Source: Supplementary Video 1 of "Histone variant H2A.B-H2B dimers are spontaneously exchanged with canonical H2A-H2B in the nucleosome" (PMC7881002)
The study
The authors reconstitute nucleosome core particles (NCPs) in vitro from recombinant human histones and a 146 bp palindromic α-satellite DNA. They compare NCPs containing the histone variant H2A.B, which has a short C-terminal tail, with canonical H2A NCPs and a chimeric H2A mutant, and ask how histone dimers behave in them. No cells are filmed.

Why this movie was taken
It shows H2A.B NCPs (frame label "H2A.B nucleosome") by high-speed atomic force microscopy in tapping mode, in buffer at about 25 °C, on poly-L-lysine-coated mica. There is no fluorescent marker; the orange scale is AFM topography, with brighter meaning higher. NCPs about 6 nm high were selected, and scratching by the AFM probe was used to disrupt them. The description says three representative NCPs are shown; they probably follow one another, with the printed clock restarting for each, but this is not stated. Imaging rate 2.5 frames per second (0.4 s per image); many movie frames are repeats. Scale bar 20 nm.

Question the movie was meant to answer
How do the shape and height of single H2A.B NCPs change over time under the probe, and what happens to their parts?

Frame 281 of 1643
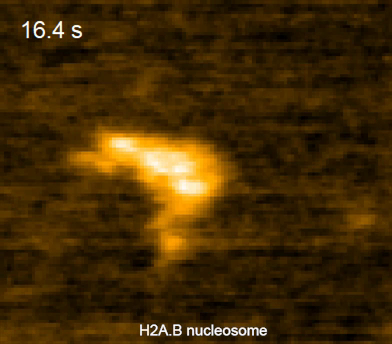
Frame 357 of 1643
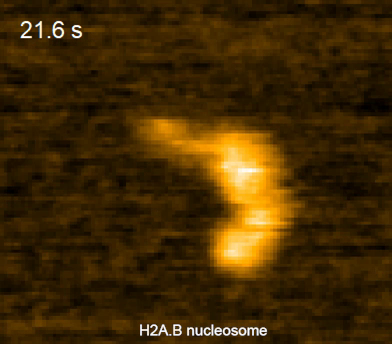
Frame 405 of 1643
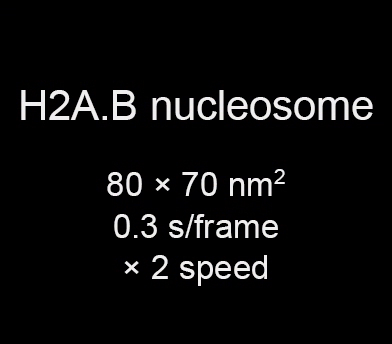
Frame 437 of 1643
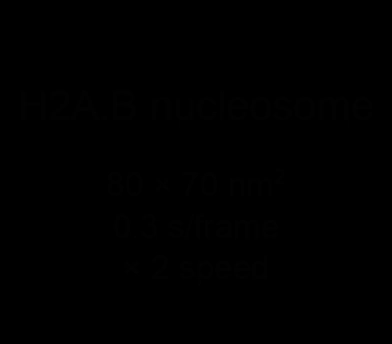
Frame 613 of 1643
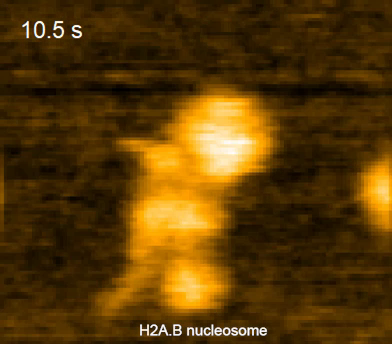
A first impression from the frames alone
One lobe is drawn in to the body, leaving a bare DNA arm at nearly constant particle volume. The lobe lies about 15 nm out at 20.0 s, about 9 nm out and lower at 20.4 s, and is absent from the arm by 21.6 s. The arm stays thin to the end, the notes find almost unchanged total volume, and the body often shows two peaks. Dissociation should remove about a quarter of the volume. Inference: a dimer slid along DNA to sit beside the tetramer. The opposite lobe stays out, so the two sides behave independently.

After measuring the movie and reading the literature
Detached histone lobe returns without leaving the particle
In one partly unravelled nucleosome scanned by a probe, a small histone lump out on a DNA arm moved back against the main body within about a second, leaving the arm bare, and the particle kept nearly all of its bulk, so the lump most likely joined the body and was not lost.

First, what could not be tested: there is no probe-force series, no true height per image, no label on the dimer, and only one H2A.B event was measured. Cause, mechanism and re-docking are therefore open.

When an H2A.B nucleosome opens under the probe, it becomes stretched DNA with a central body, probably the H3-H4 tetramer, and a smaller lobe on each arm, probably an H2A.B-H2B dimer. The question was whether one lobe is lost near the end of recording one or joins the body.

In this one event it most likely joins the body. The upper lobe lies 10-15 nm from the arm tip at 19.2-20.0 s, is lower and about 16 nm away at 20.4 s, and is gone from the arm at 20.8 s. The arm stays bare and long. Arm volume falls by about 48 relative units and the remainder gains about 38. The total is 219±13 before and 217±10 after. Each image is stretched to full contrast, but the bare arm and the noise keep the same displayed level. Against this, the gain falls 10 units short, and the total is 6% lower if only the last three images before the move are used.

The chimera movie supplies a control, also one event. A lobe visibly comes free at 20.0 s and volume drops about 15%, so such a loss is detectable. The lobe left behind then leaves its arm at about 23.6 s with no further drop, and a lobe is on that side again about nine seconds later. Loose lobes nearby mean that it may not be the same one. In recording one the lobe had already touched the body at 18.4 s and was out again at 18.8 s. A canonical H2A lobe also comes in and goes out, by eye, so the motion is not special to H2A.B.

Sliding is inferred: 0.4 s sampling cannot separate it from a hop, and transfer between touching arms occurs in the chimera. The probe may have pushed the lobe. The body does not grow visibly taller, so only adjacency is shown. Independence of the two sides is weak, since the lower lobe also changes place.

Fig. 4a shows this particle but stops at 17.2 s. The text proposes open-closed interconversion without showing a return. PMC10823521 reports canonical dimers rebinding and gliding on DNA and reversibly lobed cores. What remains new is one inward return at nearly constant volume: a new case of a known kind.

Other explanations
1. Lobe released to solution or mica (about 10%): for, dimers do leave in these movies, and the total dips 6% against the last three images; against, one visible release costs about 15% (n=1), here 0-2% against all seven images.
2. Display stretch hides a loss (about 5%): for, every image is rescaled; against, bare arm and noise keep the same displayed level.
3. Arm folds, or body slides outward over the lobe (about 5%): for, tetramers are reported to diffuse (PMC10823521); against, the bare arm is longer, not shorter.
4. Probe pushed the lobe: perhaps 40% as a contributor. Scratching was intended and no force series exists. Affects the cause, not the conservation.
5. Hop between touching DNA segments in place of sliding (about 30%): for, a lobe passes from one arm to the other between 3.6 and 4.0 s in Video 3; against, the intermediate position in frame 340.
6. Lobe is not an H2A.B-H2B dimer, for example an H3-H4 dimer (about 10%): no label; the paper says "probably".

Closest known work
Nearest: PMC10823521 (opened, selected passages). HS-AFM of canonical 601 nucleosomes with core volume tracked: a dimer that left the core can rebind DNA before gliding away, can reattach to an arm and slide along it, cores are sometimes reversibly lobed before dimer loss, and tetramers and an H3-H4 dimer diffuse on DNA. Same: dimer-sized lobes mobile on DNA, volume as readout. Left as new: a lobe out on an arm coming back to the body and staying about 3.6 s to the end of the recording at nearly constant volume, in one H2A.B particle. 
PMC7881002 (source, opened): proposes open-closed interconversion but does not show a return. 
PMC10406861, PMC7362417, PMC3863819: not opened, abstract openings only; related topics (histone exchange, H2A.B simulation, H2A.B octasome and hexasome), no comparison claimed.

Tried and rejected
Tests needed but not possible here: a probe-force series, true heights with tip deconvolution (every image is rescaled), faster sampling, a labelled dimer, and many particles. No tool calls remained for volumes in other recordings. 
A path-based kymograph for all of recording one failed where arms touch or the traced end switches (for example 286, 292), so only frames 298-400 were used, with geodesic distance as a second measure. Raw summed colour was rejected as volume because the palette is not linear in it; three mappings were compared. Crowded recordings two and three of the main movie and the canonical H2A recordings were not measured. Chimera images with strong line jumps were left out of the means.

